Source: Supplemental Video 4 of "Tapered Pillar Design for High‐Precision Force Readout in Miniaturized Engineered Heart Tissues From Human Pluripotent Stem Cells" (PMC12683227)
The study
The authors mix human iPSC-derived cardiomyocytes (70%), cardiac fibroblasts (15%) and endothelial cells (15%) in a collagen/Matrigel gel. Each 2 µL mixture (about 31,500 cells) is seeded in a silicone (PDMS) device with two flexible pillars, in a 96-well plate. They compare straight (90°) and tapered (75°, 80°) pillars, and tapered pillars of different stiffness (10 to 16 N/m).

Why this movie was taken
It appears to be one of the contraction recordings used to measure pillar displacement. Transmitted light, no fluorescent marker; the colours are not a reporter. Single panel: opaque tissue around two transparent pillars. Methods give 10 s recordings at 100 frames per second, at 37 °C and 5% CO2, on day 7, 10 or 14, beating spontaneously or paced at 1 or 2 Hz. The caption does not say which pillar angle, stiffness, day or pacing this is; it is unsure. Many frames are repeats. No scale bar or clock.

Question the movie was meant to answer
Do the tissue and pillars move during the recording, and if so, how far, how often and how regularly?

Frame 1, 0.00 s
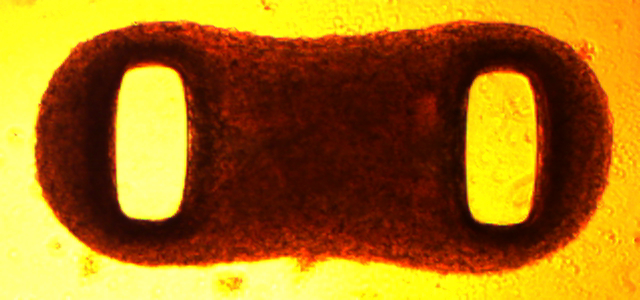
This engineered heart tissue has already remodelled into a continuous, load-bearing strip anchored around two flexible silicone pillars. Cardiomyocytes derived from human iPSCs supply the active force. In such cells, an action potential admits calcium, the sarcoplasmic reticulum releases more, and myosin pulls on actin until calcium is pumped away again. Gap junctions normally spread excitation so that the strip shortens as a unit. Fibroblasts, and probably the other cells too, pull on the collagen/Matrigel and compact it; the endothelial cells cannot be told apart here without a marker.

The frame fits that history: dense, light-blocking tissue wraps each clear pillar completely, and the free sides curve inward between them, as expected when a gel held at two ends contracts under tension. Faint streaks along one free edge run from pillar to pillar, suggesting cells or matrix aligned with the load, although sarcomeres are not resolved.

The pillars act as springs: each twitch should draw them together and their elastic recoil should re-stretch the tissue, so displacement reports force once stiffness is known. A single frame cannot show whether the tissue is resting or mid-twitch, so this pillar spacing is only a provisional reference for the extent, rate and regularity of beating.

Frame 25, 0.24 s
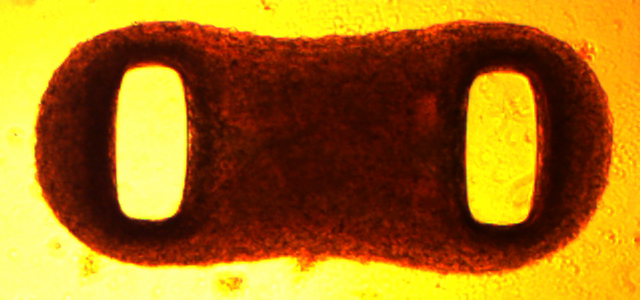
The tissue shows no detectable twitch in this quarter second: both pillars keep their spacing, and the curved free edges and the texture next to the pillars stay in place. In other iPSC-derived heart tissues, a contraction rises and relaxes over a few hundred milliseconds, so a strip caught mid-twitch should have shifted visibly. The stillness therefore makes it more likely that the opening spacing is the resting, diastolic length, although repeated frames could shorten the time truly sampled and very small movements would be missed.

Rest here does not mean slack. The inward-curved edges persist, consistent with steady tension from compacted matrix and non-muscle contractility balanced against the pillars' elastic resistance. In the cardiomyocytes, cytosolic calcium is probably low and few cross-bridges are cycling, but calcium is not measured. No beat has been seen yet, so rate and regularity remain open.

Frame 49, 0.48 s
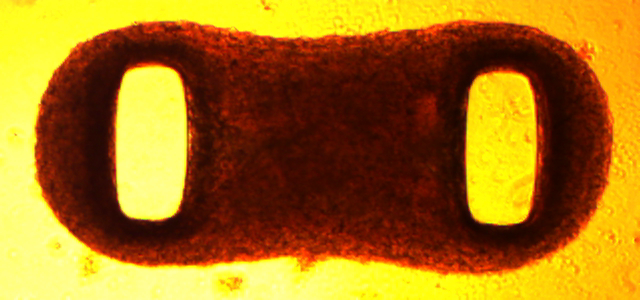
The tissue is still between beats: neither pillar is drawn inward, the waist keeps its curve, and the fine texture beside the pillar holds its place throughout. With nearly half a second of labelled time now free of movement, the opening spacing looks more secure as the diastolic reference.

If the labels are real time, this stillness argues against effective 2 Hz pacing, which would fit a whole contraction and relaxation into about every 0.5 s. A 1 Hz or slower spontaneous rhythm remains possible. Repeated frames or slowed playback would make the true pause shorter and weaken that inference.

Mechanical quiet need not mean electrical quiet. iPSC-derived cardiomyocytes typically have little of the potassium current that stabilises resting voltage, and many drift toward threshold through pacemaker current and spontaneous calcium release. Some cells here may be doing so, but voltage is not measured, and no beat has yet shown that this strip is active.

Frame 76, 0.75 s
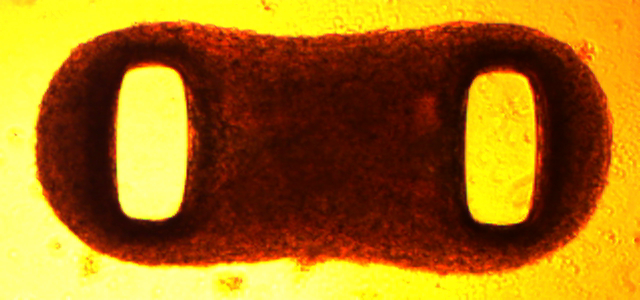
The strip makes its first visible twitch, so its cardiomyocytes are active and pulling together. After holding still to about 0.52 s, the tissue on both sides of the middle starts to move inward at about 0.53 to 0.55 s, and the shift is nearly at its maximum by 0.75 s. Both pillars and the rounded tissue ends are drawn toward each other; the gap between the pillars closes by only about 0.3%, which is small but well clear of the resting flicker.

Calcium released in coupled cardiomyocytes has probably engaged enough cross-bridges to pull against the pillars. The muscle shortens more than the pillars yield: the middle of the strip shortens by about 2.4% lengthwise, so the tissue next to each pillar must be stretched to make up the difference. At the same time both free edges bulge outward and the waist widens by about 1.6%, as expected of a soft, nearly incompressible tissue that shortens along its length.

No relaxation is clear yet, so beat duration remains open. The late onset supports the opening spacing as the diastolic reference, but one twitch gives no rate.

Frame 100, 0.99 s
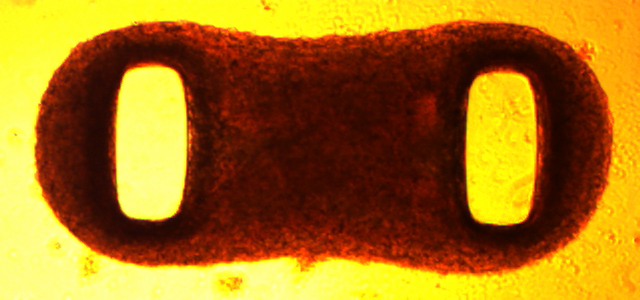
The strip peaks at about 0.77 s and relaxes, which completes a full twitch. From about 0.8 s the tissue slides back from the middle, the waist narrows and the rounded ends move outward, while lengthwise streaks along the free edge become clearer again, as in the opening frame. By 0.99 s only a few percent of the pillar and tissue displacement remains, so the strip is almost back at its resting length.

Shortening and re-lengthening take similar times: the pillars cover most of their inward travel in about 0.15 s and most of their return in about 0.12 s, and the whole movement lasts about 0.4 s. Cross-bridges must therefore switch off about as fast as they switched on. That probably means calcium is cleared promptly into the sarcoplasmic reticulum or out of the cell, with the bent pillars and strained matrix helping to pull the tissue out; calcium is not measured. With no second beat, rate and regularity remain open.

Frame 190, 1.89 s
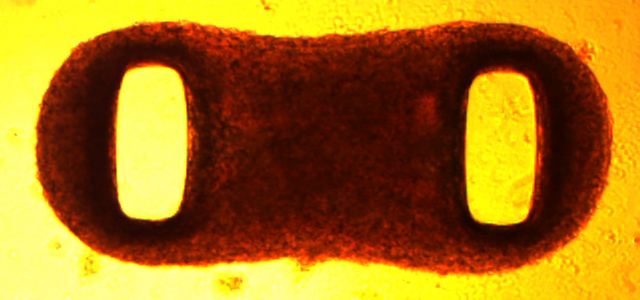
The strip rests and then twitches a second time, so its beating repeats. The tissue settles fully within a few hundredths of a second of 0.99 s and holds still until about 1.52 s. It then shortens from about 1.53 s, peaks near 1.77 s and is already re-lengthening at 1.89 s, when only about half of the pillar displacement remains. At the peak the pillars have closed their gap by about 0.3%, as in the first beat.

The two onsets lie 1.00 s apart. If the labels are real time, that is one beat per second, which fits either 1 Hz pacing or a spontaneous rhythm near 60 per minute; a single interval cannot separate these or establish regularity.

During the pause, the cardiomyocytes probably reloaded their calcium stores and recovered excitability. The second twitch matches the first within a few percent in pillar movement, mid-strip shortening and waist widening, which suggests comparable activation and similar force in both beats.

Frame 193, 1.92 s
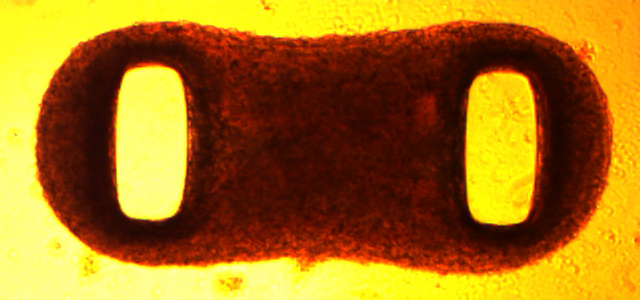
The strip is in the fastest phase of relaxing from its second twitch. Over just 0.03 s, the tissue beside each pillar slides away from the middle of the strip, the waist narrows, and the pillars spread, giving up roughly a third of their twitch displacement. The lengthwise streaks along the free edge become clearer, as they did when the first beat relaxed.

As calcium is cleared from the cardiomyocytes, cross-bridges probably detach much faster than new ones form, so the bent pillars and strained matrix can re-stretch the tissue. Tissue and pillars recoil together here, so the elastic pillars are following the loss of active force with little lag.

This relaxation comes 1.00 s after the first, matching the interval between the two onsets. The whole contraction and recoil cycle has therefore repeated with the same timing, although two beats still cannot establish regularity.

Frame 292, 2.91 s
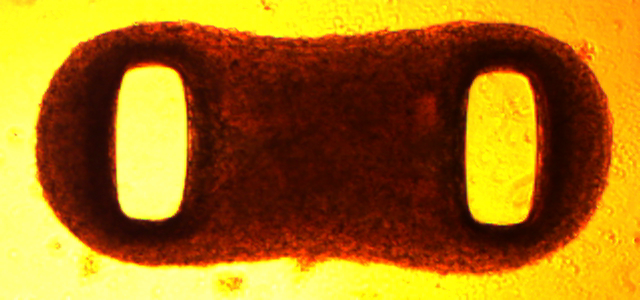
The strip finishes its second relaxation, rests, and then twitches a third time. The tissue is back at its resting length by about 2.0 s and holds still to about 2.52 s, with neither pillar moving. With calcium probably low, few cross-bridges oppose the balance between matrix tension and the elastic pillars.

From about 2.53 s the middle of the strip shortens again, the free edges bulge outward and the pillars close their gap by about 0.3%, with a peak near 2.77 s. By 2.91 s the strip is relaxing, and somewhat less than half of the pillar displacement remains. Size and shape of the twitch match the first two.

Three onsets now lie 1.00 s apart, each with about 0.4 s of movement and about 0.6 s of rest. That supports a steady rhythm of one beat per second, driven either by pacing or by a regular spontaneous pacemaker.

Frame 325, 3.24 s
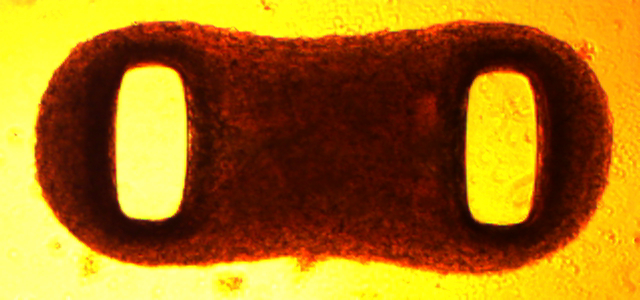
The strip completes the relaxation of its third twitch and returns to rest. Between 2.91 and about 3.0 s, both rounded ends move outward, the pillars spread back to their resting gap, the waist narrows, and the lengthwise streaks along one free edge sharpen as they did in the two earlier relaxations. The tissue then stays still to 3.24 s.

Calcium removal and cross-bridge detachment are probably letting the bent pillars and strained matrix re-stretch the muscle, with little left to recover once it nears diastolic length. Opposite ends moving apart together is mechanical recoil and not a change of focus.

Relaxations now reach their halfway points near 0.9, 1.9 and 2.9 s. Three beats of equal size at equal intervals make a regular rhythm of one per second likely, whether paced or spontaneous.

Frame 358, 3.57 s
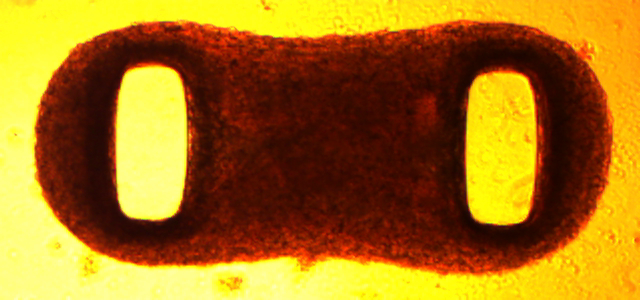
The strip stays in diastole for most of this interval and begins its fourth twitch at the end. The tissue beside the pillar, the rounded ends and both pillars hold their places from 3.24 to about 3.52 s. The cardiomyocytes are probably at low calcium with few force-generating cross-bridges, while matrix tension balances the pillars' elastic pull.

At about 3.53 s the muscle starts to shorten: by 3.57 s the waist has widened by about a quarter of its usual twitch amount, and the pillars have begun to close. The tissue again leads the pillars slightly, as expected if shortening muscle must first take up the compliance of the tissue around each pillar.

This onset comes 1.00 s after the third, on the same schedule as before, so the rhythm of one beat per second continues if the labels are real time.

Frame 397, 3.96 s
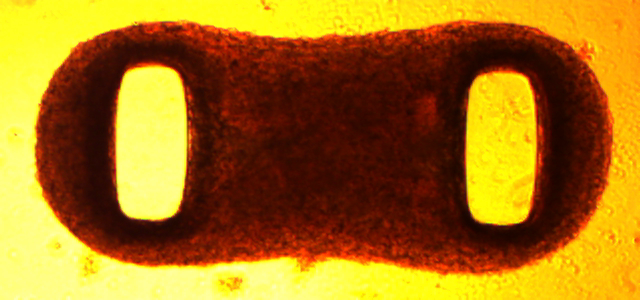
The strip completes its fourth twitch. Shortening that was just under way at 3.57 s peaks near 3.77 s, with the middle of the strip drawn in, the free edges bulged outward, the lengthwise streaks blurred and the pillar gap closed by about 0.3%. The steep part of the recoil falls around 3.9 s, and by 3.96 s only about a tenth or less of the displacement remains, with the streaks sharp again.

Calcium was probably released at the start of this interval and largely cleared by its end, so cross-bridges loaded the pillars and let them go within about 0.4 s. The bent pillars and strained matrix then probably pulled the tissue back to length.

The beat follows the third by 1.00 s and matches the earlier ones in size. Four equal beats at equal intervals strengthen the case for a regular rhythm, with 1 Hz pacing and a regular spontaneous pacemaker both still possible. The tissue's overall shape and anchorage are unchanged.

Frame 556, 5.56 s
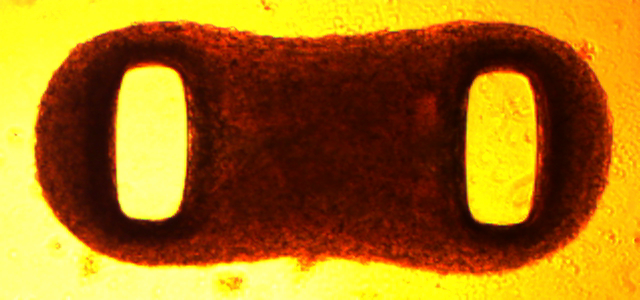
The strip finishes relaxing from its fourth twitch, rests, completes a fifth, and has just begun a sixth. It is at resting length from about 4.0 to 4.52 s. Shortening starts at about 4.53 s and peaks near 4.77 s; the tissue beside the pillar shifts and the lengthwise streaks along the free edge blur while the free edges bulge outward. The streaks have largely recovered by 4.93 s and the strip is at rest again by about 5.05 s. At 5.56 s a small inward movement and widening of the waist mark the next onset.

Calcium clearance and cross-bridge detachment probably allow the elastic return, as before. The pillars close by only about 0.3% of their gap, so tissue deformation again shows the beat more strongly than pillar bending does.

The fifth onset falls 4.0 s after the first, exactly four intervals of 1.00 s with a beat in each. Pacing at 1 Hz now looks more likely, though a regular spontaneous pacemaker would look the same. Resting shape and anchorage are unchanged, with no sign of slipping.

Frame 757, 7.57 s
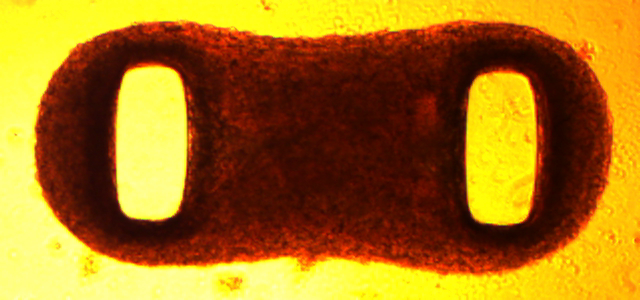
The strip completes its sixth and seventh twitches and begins its eighth, returning to the same resting state between them. The sixth, just starting at 5.56 s, peaks near 5.77 s and has relaxed by about 6.05 s. The seventh starts at about 6.53 s: the tissue beside the pillar has rearranged by 6.70 s and stays displaced at 6.83 s, while the streaks along the free edge blur and the free edges bulge outward. Most of that detail is back by 6.95 s. The strip then rests until about 7.53 s, and at 7.57 s the eighth shortening is under way.

Every interval is 1.00 s and the pillar displacement stays the same within about 2%, so excitation, calcium cycling and force are probably repeating without fatigue or build-up from beat to beat. Such steadiness makes 1 Hz pacing the more plausible source of the rhythm, but a regular spontaneous pacemaker is not excluded.

Quick recovery and a rest of more than half a second suggest that calcium clearance finishes well before the next excitation. Unchanged resting spacing and anchorage show no visible slipping or growing contracture.

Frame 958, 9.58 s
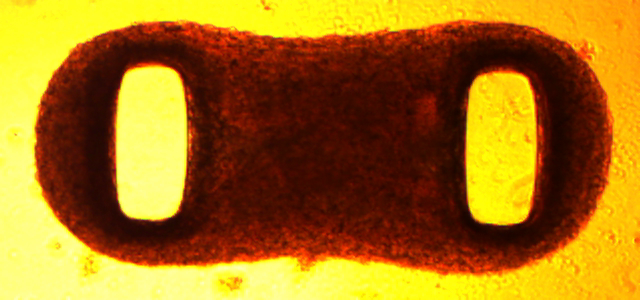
The strip completes its eighth and ninth twitches and begins its tenth, so its excitation, force and recoil cycle is still intact late in the recording. The eighth peaks near 7.77 s and has relaxed by about 8.05 s. The ninth starts at about 8.53 s: the tissue beside the pillar has shifted by 8.71 s, the streaks along the free edge are still blurred at 8.84 s, and they recover largely by 8.96 s. After another rest, the tenth starts at about 9.53 s, and by 9.58 s the waist has already widened by more than a third of its usual twitch amount.

Active displacement lasts about 0.4 s in each cycle, probably set by how fast the cardiomyocytes clear calcium and their cross-bridges detach.

The intervals remain 1.00 s, with a beat in every one so far. A spontaneous pacemaker usually varies more than this from beat to beat, so 1 Hz pacing is favoured without being proven. The pillars close by about 0.3% of their gap each time, and the unchanged resting spacing shows no visible slipping or contracture.

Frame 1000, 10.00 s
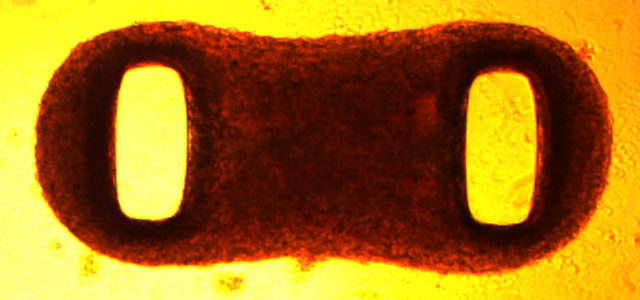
The strip completes its tenth twitch and is almost back at rest when the recording ends. The shortening already under way at 9.58 s peaks near 9.77 s, with the free edges bulged outward and the lengthwise streaks blurred. Recoil is steepest around 9.9 s, and at 10.00 s the pillars are back at their resting gap to within a few percent of the twitch, with a trace of waist widening left.

The beat arrives 1.00 s after the ninth, so the strip has contracted once in every second of the recording without a skipped or extra twitch. Pillar displacement varies by only about 2% between beats, which means each activation recruits about the same force. In cardiac muscle that fits full recovery of excitability and of the calcium stores between beats, though neither voltage nor calcium is measured.

The near-constant interval favours 1 Hz pacing over spontaneous beating if the labels are real time, but no stimulus is shown. The resting gap at the end equals that at the start, so the tissue stays firmly anchored and develops no visible contracture.

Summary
Cardiomyocytes shorten a compacted tissue strip against two elastic pillars, which, with the strained matrix, probably re-stretch it. The strip twitches ten times, starting near 0.53 s and then every 1.00 s, with the last onset near 9.53 s. Each twitch peaks about 0.24 s after onset and is over within about 0.4 to 0.5 s, leaving more than half a second of rest. Most of the shortening takes about 0.15 s and most of the recoil about 0.12 s, so relaxation is not slower than contraction. The displacement is a rounded hump, not a held plateau.

In each beat the middle of the strip shortens by about 2.4%, the waist widens by about 1.6% as both free edges bulge outward, and the pillar gap closes by about 0.3%.

Calcium release and clearance probably drive each cycle but were not measured. The resting pillar gap is the same early and late in the recording, with no visible slipping or contracture.

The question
Answered for how often and how regularly; answered only in relative terms for how far. Tissue and pillars both move, ten times in 10 s, at intervals of 1.00 s that vary by only a few thousandths of a second, with no skipped or extra beat. Pillar movement is small but clear: each pillar moves inward, together closing the gap by about 0.3%, with about 2% variation between beats. Without a scale bar this cannot become micrometres or, with stiffness unknown, force. Two other recordings from the same study (Supplemental Videos 3 and 5) also beat every 1.00 s. Three tissues sharing one exact rate strongly suggest 1 Hz pacing, if the labels are real time, although no stimulus is shown. Neighbouring images, at 0.02 s spacing, are never identical, so repeated frames do not explain the rhythm.

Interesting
1. The tissue moves several times more than the pillars. The middle shortens by about 2.4% while the tissue beside each pillar stretches by roughly 3%, so much of the shortening is spent stretching tissue in series and the contraction is close to isometric for the pillars. The observation is secure in the focal plane; whether the stretched zones are passive or only weaker is a guess. In Supplemental Video 3 the pillars close about three to four times further in the image, but its design is unknown too. Strain maps combined with alpha-actinin staining near the pillars, and softer pillars, would test this.

2. The free edge darkens during every beat in the kymograph. This is mostly the edge bulging outward, which carries denser tissue under the sampled line: once the movement is allowed for, the darkening almost disappears. It is therefore not evidence that the tissue thickens out of plane. Widening of the waist fits a nearly incompressible tissue; side-view imaging or optical coherence tomography would show whether thickness changes as well.

3. Lengthwise streaks run along one free edge, whereas the middle looks less ordered, and they blur as the strip shortens. Tension may align cells and collagen preferentially at the margin, creating a stronger or faster-conducting band. Low confidence, because the opaque middle hides structure. Test with alpha-actinin, vimentin and CD31 staining, collagen second-harmonic imaging, and optical mapping of voltage or calcium.

